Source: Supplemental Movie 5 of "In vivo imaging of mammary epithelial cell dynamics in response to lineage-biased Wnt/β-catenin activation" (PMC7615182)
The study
The authors switch on a stabilised form of β-catenin in either luminal or basal cells of the mouse mammary gland, and film the living tissue through an implanted imaging window to see how the cells behave.

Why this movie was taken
It is part of the short-term imaging of the basal-cell model, 24-72 h after tamoxifen. The mouse is a pubertal, anaesthetised SMACre/β-cat female (SMA-CreERT2; R26-mTmG; Catnb+/lox(ex3)). Tamoxifen switches recombined basal cells and their progeny from membrane tdTomato to membrane GFP (green) and induces stabilised β-catenin; GFP is an indirect marker of mutant status. Red: membrane tdTomato in non-recombined epithelial cells. Faint blue/cyan is probably collagen (second harmonic signal), as in the companion movies. The text links the movie to a terminal end bud, the growing duct tip, with GFP+ basal cells lying inside its body ("cap-in-body" cells). Single panel, two-photon microscopy, one frame every 30 min, 12 h 30 min in total. No scale bar is visible.

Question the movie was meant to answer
What do GFP+ basal cells with stabilised β-catenin do in the living gland over several hours, in position, shape, arrangement and persistence?

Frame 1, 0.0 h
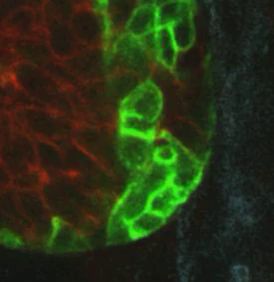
A terminal end bud drives the pubertal mammary duct forward into stroma. Its outer cap layer of basal-type cells normally lies against the basement membrane around a multilayered luminal body, and other work shows cap cells dividing, supplying the ductal basal layer and sometimes entering the body, where many die. Wnt/β-catenin signalling helps set basal identity and proliferation. Here, tamoxifen has stabilised β-catenin in SMA-expressing cells, so the movie asks whether membrane-GFP cells, presumed mutant, hold their place, rearrange, divide or disappear.

At the start, GFP+ cells line parts of the bud's rounded margin and also form a cohesive group several cells deep, reaching inward to the tdTomato+ body cells. They are plump and polygonal rather than elongated like mature ductal myoepithelium, fitting cap-like cells. Their borders are brightest where two labelled membranes meet, showing close packing. The outer edge is smooth, with probable collagen beyond it and no GFP+ cell visibly invading the stroma. A small ring of GFP membrane within the group could be a rounded or dying cell, or a cell cut near its end. One optical section cannot show whether the inner cells have left the cap layer or still touch it out of plane.

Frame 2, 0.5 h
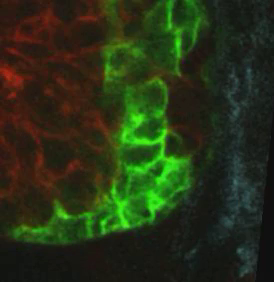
The GFP+ cells keep their cohesion, and the inner group still looks like an extension of the cap layer rather than a set of loose cells. Along the bud's margin, faint patches of GFP membrane now resolve into an almost continuous row of short, narrow cells. This row joins the plump cells at the curve and then a stack reaching up beside the tdTomato+ body. Cap-like cells probably hold together through cadherin junctions, which contain β-catenin, but the movie cannot show whether the stabilised form strengthens them.

The tdTomato+ network and the collagen have changed too, so much of the new pattern probably comes from a slightly different optical plane. Half an hour is too short for division or new GFP expression to fill the row. The bright small ring is no longer recognisable; it may have changed shape, been cleared or left the plane, so its loss does not establish death. No GFP+ cell visibly crosses the smooth outer edge.

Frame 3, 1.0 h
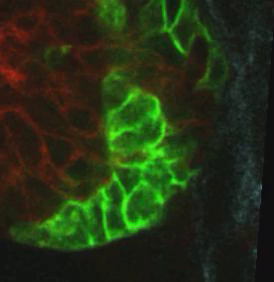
The GFP+ cap-like cells appear to be repacking while staying joined. Along the curved margin, the row that looked short and narrow now contains taller, wedge-shaped cells reaching from the smooth outer edge to the tdTomato+ body. Cells could change this way by shifting junctions and cortical actomyosin tension, without dividing. Some tdTomato+ landmarks persist nearby, so sideways drift alone does not explain the new pattern, but a small change in depth still could.

One GFP+ cell at the curve now looks large and round. It may be rounding for mitosis, or be cut through its widest part; no cleavage is visible. Above it, a rounded cluster is partly set apart by a thin, tdTomato-tinged strip, which weakens the earlier impression of one continuous stack. A faint GFP+ profile also appears alone deeper in the body, a possible cap-in-body cell whose arrival was not seen. Short GFP+ points face the stroma, but no cell body has entered it.

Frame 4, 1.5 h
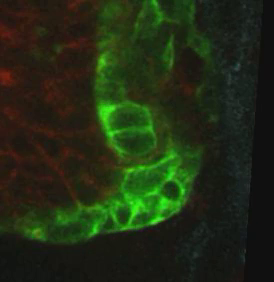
The GFP+ group now separates more clearly into a cap layer along the margin and an inner pair of cells within the body. The rounded cluster has resolved into two dome-shaped cells sharing one straight, complete border, with a thin tdTomato-tinged gap between them and the marginal cells. They could be sisters from a recent division, since dividing cells leave a flat interface as they part. However, a partial partition was already present at 1.0 h and no cleavage furrow was seen, so two older neighbours in sharper focus fit equally well. GFP membrane continues up one side of the pair, so it is not fully isolated.

At the curve, the large round cell has given way to smaller profiles and a broad polygonal cell. Mitosis is unproven because GFP+ cells elsewhere changed too, implying a depth shift. A dark, round, GFP-rimmed space may be a vacuole or an unlabelled cell. The stroma-facing points are gone and the outer edge is smooth, so they do not support sustained invasion.

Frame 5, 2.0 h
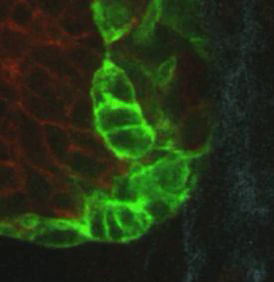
The inner GFP+ cells hold together as a column within the body. The two cells from 1.5 h keep their shared border, so this is a lasting contact, though its persistence cannot show whether they are sisters. A third, tapered cell now resolves directly above them, correcting the earlier view of an inner pair: this is a chain of at least three. A thin GFP+ neck reaches from its tip toward another labelled cell, probably a stretched contact or protrusion; nothing shows it to be a division bridge. tdTomato+ cells flank the column, and the narrow gap from the marginal cells remains.

In the cap layer, several cells now stand narrow and side by side, next to flatter cells along the margin. Crowding or actomyosin-driven lengthening could cause this, but the sharper tdTomato+ network and altered collagen again suggest a change in depth. The dark GFP-rimmed space is no longer recognisable, leaving its identity open. No GFP+ cell body has entered the stroma.

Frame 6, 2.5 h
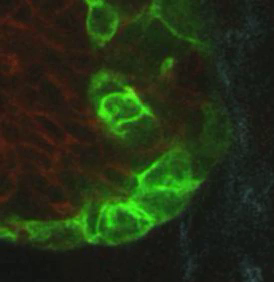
The inner GFP+ column stays in place within the body, but only its middle cell remains sharply outlined. The tapered cell above it has dimmed, and the lower cell keeps little more than a hooked piece of membrane and a faint haze. The wider gap from the cap layer therefore comes mostly from losing the lower cell's outline, not from the column moving inward. That cell has probably tilted or slipped out of the optical plane; nothing like shrinkage or fragmentation suggests death. The middle cell now contains small GFP+ loops, perhaps internalised membrane or a grazing view of its surface.

The thin neck above the column is gone, and the labelled cell it pointed to shows a rounded end. A stretched contact may have released, though a change in depth could also hide it.

In the cap layer, broader profiles replace most of the narrow cells, so the earlier crowding was not a stable arrangement in this view. Faint GFP along the collagen-facing flank suggests more cap cells just out of focus. The outer edge remains smooth.

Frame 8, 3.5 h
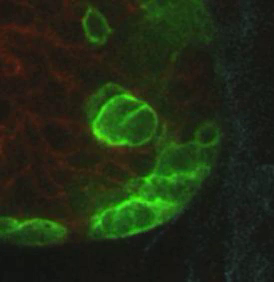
The inner GFP+ cells have persisted as a compact cluster in the body and now look rounder. The lower cell that faded at 2.5 h returned within half an hour, supporting loss from the optical plane rather than death. It and its neighbour share one smooth, convex outline, as expected if cohesion and cortical tension minimise the pair's exposed surface. Their straight border nearly crossed the pair at 3.0 h but now stops partway. That order argues against a cleavage furrow closing; the border has probably tilted, and cell fusion is not shown. A dimmer third cell still caps the pair.

In the cap layer, a widening, tdTomato-tinged gap now separates the flat marginal cells from the plump group at the curve. Non-recombined cells may lie between them, so the GFP+ row is not continuous here, though depth could contribute. A small GFP+ ring has sharpened at the collagen-facing flank, where only haze lay before; it could be a rounded cell, a bleb or a cell tip, and it stays within the bud's outline.

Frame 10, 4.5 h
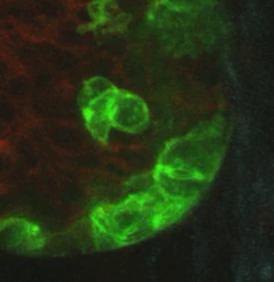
The inner GFP+ cells stay attached but give up their shared rounded outline, so that compact shape was a passing state. The pair first separated into a smooth, round cell and a ragged neighbour; that neighbour is now a wedge with a pointed tail toward the cap layer, and a notch has opened between them. The third cell still touches the group. Uneven cortical tension and local actin protrusion, with junctions holding, could produce this; no cell has left or fragmented. Deeper in the body, the isolated GFP+ cell, a simple oval at 3.5 h, had a crumpled end by 4.0 h and is now an irregular, lobed profile. Blebbing of a failing cell would look like this, though protrusions, an oblique cut or clipping by the edge of the view are possible.

In the cap layer, a flat marginal cell sent a short process into the gap, but its end is now rounded and farther back. Dim tissue spans the gap, so the margin itself remains continuous. Nested membrane contours in the plump group may be overlapping cells or tissue motion during scanning. The small flank ring did not persist, and the outer edge remains smooth.

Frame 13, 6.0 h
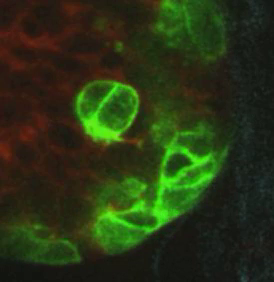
The inner GFP+ cells have pulled back into a compact group, so contact holds while shape changes reversibly. The wedge's tail shortened first, the notch then closed, and two cells now share a straight border inside one smooth outline. The pair has probably changed membership: the former third cell seems to have broadened against the round cell, while the wedge condensed into the bright crescent beneath them. That crescent could be a squeezed or folded cell, overlapping membrane, or a shrinking cell. The new border therefore need not mark division.

The isolated deeper cell is probably dying. Its lobed profile gave way within half an hour to a round bead of about a fifth of its area, which became a doublet and then small bodies in the same region. Fragmentation explains this better than depth change alone. Part of the cell lay at the edge of the view, however, so it may have slipped out, and no death marker is present.

In the cap layer, a tdTomato-tinged cleft now parts the plump group's inner side, although its cells still join at the margin. Dark GFP-rimmed spaces, the largest present since 5.0 h, may be unlabelled cells or gaps. The flat marginal cell has extended a pointed end toward the group, narrowing the gap, probably by spreading, with depth contributing. No GFP+ cell body crosses into stroma.

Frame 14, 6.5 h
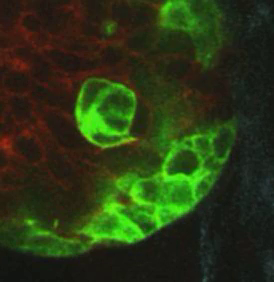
The inner GFP+ cells stay joined while their contacts tilt and reshape. The bright crescent beneath the pair has opened into a thin-walled profile with a dark interior and a point toward the cap layer. This favours a squeezed or folded living cell over the shrinking cell suggested at 6.0 h. The pair's straight border is now a broad, curved band, probably membrane lying obliquely in the section, so the contact has turned rather than been lost.

In the cap layer, plump cells now occupy most of the cleft, leaving only a small tdTomato-tinged pocket, and the group's tapered end meets the flat marginal cell. The GFP+ row is therefore nearly continuous again, so the earlier gap was not a lasting break. Cell spreading could close it, but the many new small profiles, sharper tdTomato+ network and altered collagen indicate a strong depth contribution; divisions cannot be inferred. A large dark space stays GFP-rimmed but is rounder, its identity still open. The stromal edge remains smooth.

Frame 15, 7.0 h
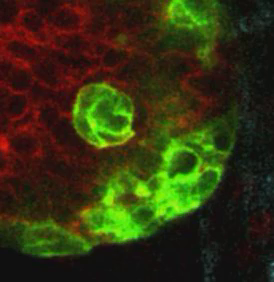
The inner GFP+ cells have drawn into a smoother, rounder cluster, with the point toward the cap layer shortened to a small corner. The broad band from 6.5 h has resolved into thin, curved membranes, as expected if that contact lay obliquely and has since tilted. These lines now look nested, with one cell probably wrapped around another; overlap could look the same, and engulfment is not shown. Cortical tension acting through maintained contacts could round the group this way.

In the cap layer, sharp polygonal borders have given way to bright, merged membrane, probably cell surfaces seen face-on or in motion, not cell fusion. The tdTomato-tinged pocket has widened between two compact GFP+ bodies, which may be folded membrane, cell tips or debris, so its near-closure at 6.5 h did not last in this view. The large dark space persists. Brighter tdTomato throughout the body means the yellower GFP+ membranes need not signal any change in recombination. The stromal edge stays smooth.

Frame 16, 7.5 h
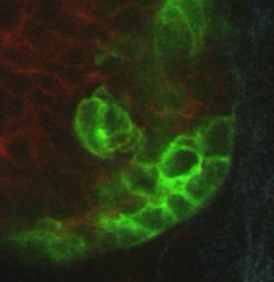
The GFP+ cap cells stand as an ordered epithelial row again, each reaching the smooth outer edge and sharing straight side walls with its neighbours. Borders this distinct confirm that the merged membrane at 7.0 h was not cell fusion. Side walls are brighter than the stroma-facing edge, as expected where two labelled membranes meet. The compact bodies around the tdTomato-tinged pocket are gone, making debris or cell tips less certain. The tdTomato has only returned to its earlier level after one unusually bright frame, so its dimming says nothing about depth. The pattern of body-cell membranes has changed strongly, however, so the plane or tissue has shifted and this order need not have been newly built.

The inner cluster has become oval, with two main cells side by side, which weakens the idea that one wraps another. A bright spot on their border is probably folded or converging membrane. A thin-walled profile now projects toward the cap layer, and faint GFP nearly spans the gap to a dim, more inward cap-group cell. This could be renewed contact or a connection previously out of plane. The large dark space persists beneath a second GFP+ contour.

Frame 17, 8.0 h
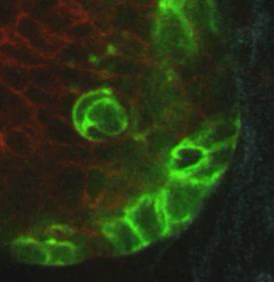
The inner GFP+ cells have drawn into a nearly round cluster, with one round cell set inside a crescent-shaped neighbour. This revives the wrapping idea that I weakened at 7.5 h. Partial enclosure under unequal cortical tension could produce it, as in early cell-in-cell events elsewhere, but tilted overlap fits too and engulfment is not shown. The projection toward the cap layer has gone, leaving a GFP+ speck near its former end, so that near-contact did not last in this view. Where the isolated deep cell collapsed, two round GFP+ bodies are now distinct. Small bodies have stayed in this region for three hours without a whole cell outline returning, which fits fragments of a dead cell better than tips of a living one.

In the cap layer, taller, broader cells span from margin to body, while the dim inward cell is lost, so depth probably contributes. The large dark space has narrowed around an inward GFP+ hook, showing that its rim can deform. Farther along the margin, two flattened cells now share a clear border, probably through sharper focus rather than division. The outer edge stays smooth.

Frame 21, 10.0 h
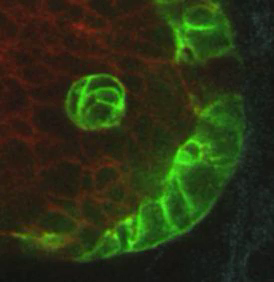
The inner GFP+ cells have rounded into a compact ball that now lies well inside the tdTomato+ body. The clear distance to the cap layer is about one cluster width, against roughly a third at 6.0 h, and the bud's outer edge has also moved outward. Bud growth, or body cells filling in behind the cap, could separate them; a section shifting toward the bud's wider middle would look similar. The cluster was briefly angular at 8.5 h and rounded again by 9.0 h, so its shape still changes reversibly. Several straight and curved borders now divide it, making the wrapped pair at 8.0 h look more like overlapping cells in a larger group than engulfment. Divisions could add borders, but no furrow was seen, and tilting or a new plane would also reveal them.

In the cap layer, borders blurred at 9.0 h, then resolved into tall cells along a nearly continuous outer edge. The large dark space has shrunk to a small ring holding a GFP+ body, possibly a folded cell, debris or a tapered cell tip. Polygonal GFP+ cells now resolve farther along the flank while the flat marginal pair fades, again implicating depth. Of the two deep bodies, one lingered faintly at 8.5 h and neither remains from 9.0 h, so they were cleared or left the plane. No GFP+ cell enters stroma.

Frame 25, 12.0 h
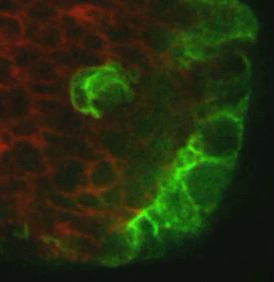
The inner GFP+ cells hold their place and contacts in the body, then their shared outline opens. A long border, an arched border and a small round cell beneath the arch stay recognisable through 11.5 h, so the ball was a stable grouping for over an hour, though nesting and overlap remain indistinguishable. A notch appears in its lower side at 11.5 h, and by 12.0 h that side is open and ragged, with a faint bump opposite. Cells may be loosening or blebbing, but most internal borders have blurred together, as a shift in depth would cause, so neither dispersal nor death is shown. The collagen signal and the dark level of the image fell together, so its loss is not evidence of a change in stroma.

In the cap layer, tall cells blur into overlapping membranes, and two large, rounded profiles resolve at the curve. Mitotic rounding is possible, but no furrow appears. GFP-walled profiles gradually resolve in the flank gap, so that gap was probably partly filled by labelled cells out of plane. The small ring with its GFP+ body vanished within half an hour, its identity still open. No GFP+ cell visibly enters the stroma.

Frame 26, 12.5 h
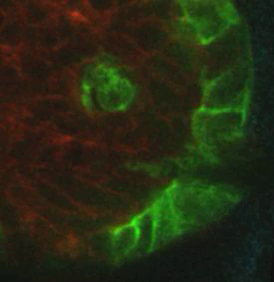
The inner GFP+ cells close their outline again, so the ragged opening at 12.0 h was not the start of dispersal. A round cell now has a complete border, with a dark slit between it and a crescent-shaped neighbour. Nesting and overlap still look alike.

In the cap layer, tall cells with straight side walls reappear at the curve, and a box-like cell with a sharp transverse border resolves along the flank. A dark gap, crossed inward by faint GFP+ strands, now splits the row. It opened within one frame: the bud's edge is indented there, while the cell beside it juts beyond its previous edge. Tissue movement during the scan would produce this, so a real split is possible but less likely. One large rounded profile now tapers, but it lies in this distorted zone, so its shape says little about mitosis; no daughters are visible.

Over 12.5 h, these presumed mutant cells mostly persist as a cohesive cap layer and an inner cluster, repeatedly reshaping and growing farther apart. One isolated inner cell probably died. Division and stromal invasion were not demonstrated, and without control cells the movie cannot attribute this behaviour to stabilised β-catenin.

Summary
A terminal end bud extends the mammary duct by keeping a basal-type cap layer around a luminal body. GFP+ basal cells, presumed to carry stabilised β-catenin, occupied both places. At 0.0 h plump cap cells packed along the margin, with a cohesive stack reaching inward among tdTomato+ cells. By 2.0 h that stack was a column of at least three cells, narrowly separated from the cap layer. It then alternated between rounded and irregular shapes: compact at 3.5 h, notched at 4.5 h, compact at 6.0 h, oval at 7.5 h, ball-like at 10.0 h, open at 12.0 h and closed again at 12.5 h. Lasting adhesion with changing cortical tension could produce this cycle. Meanwhile the cluster and cap layer moved apart. An isolated GFP+ cell near the column went from oval (3.5 h) to lobed (4.5 h), then to small round bodies (5.0 to 8.0 h), and probably died. Cap cells varied between tall, wedge-shaped and flat, with ordered side walls at 7.5 h; the split row at 12.5 h is probably tissue motion. Changes in optical plane contributed throughout, so some apparent remodelling reflects different parts of the same cells.

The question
The movie answers this partly. GFP+ cells persist in both compartments to 12.5 h. The inner cells are best seen as cap-in-body cells at 2.0, 6.0 and 12.5 h, surrounded in this section by tdTomato+ tissue. They remain clustered while their shapes and contacts change (2.0, 6.0, 7.5 h). Persistence is not universal: one isolated inner cell probably fragmented. The cap cells keep epithelial contacts, clearest at 7.5 h, but their row is not continuously intact in view. No GFP+ cell body visibly enters the stroma. Individual cells cannot be followed throughout, entry into the body was not seen, and division cannot be excluded. Wild-type end-bud cells also exchange places without a preferred direction [PMC8217050], and GFP+ luminal cells without the mutation stay grouped in a companion movie, so stabilised β-catenin cannot be named as the cause.

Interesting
1. The clear distance between inner cluster and cap layer grew from about a quarter of a cluster width (2.5 to 4.5 h) to slightly more than one (10.0 to 12.0 h), while the outer edge moved outward by about a third of a cluster width. Bud growth may carry the cap outward and leave inner cells behind. Confidence is moderate for the separation in this section, low for its cause, because a plane moving toward the bud's wider middle could mimic it. Registered z-stacks would test it.

2. The isolated inner cell probably died while the clustered ones persisted. In normal end buds, cap cells that enter the body preferentially undergo apoptosis, and detached cap cells are prone to anoikis [PMC4845990], so contact with other basal cells might protect mutant ones. Confidence is moderate for death and low for protection, from one cell at the edge of the view. A caspase reporter, comparing single and clustered cells, would test it.

3. Inner cells repeatedly share a smooth outline with crescent-shaped or nested profiles (6.0, 8.0, 12.5 h). In the companion nine-day movie, mutant cap-in-body groups are large concentric whorls by 48 h, so nesting here may be an early form of that arrangement. Confidence is moderate for cohesion, low for enclosure. Three-dimensional imaging, E- and P-cadherin staining and wild-type GFP+ basal controls would help.

4. A dark, GFP-rimmed space within the cap group appeared by 5.0 h, was rounded at 7.5 h and was a small ring at 10.0 h. It could be fluid, a vacuole or an enclosed non-recombined cell. Confidence in its identity is low; nuclear labelling and a fluid tracer would distinguish these.

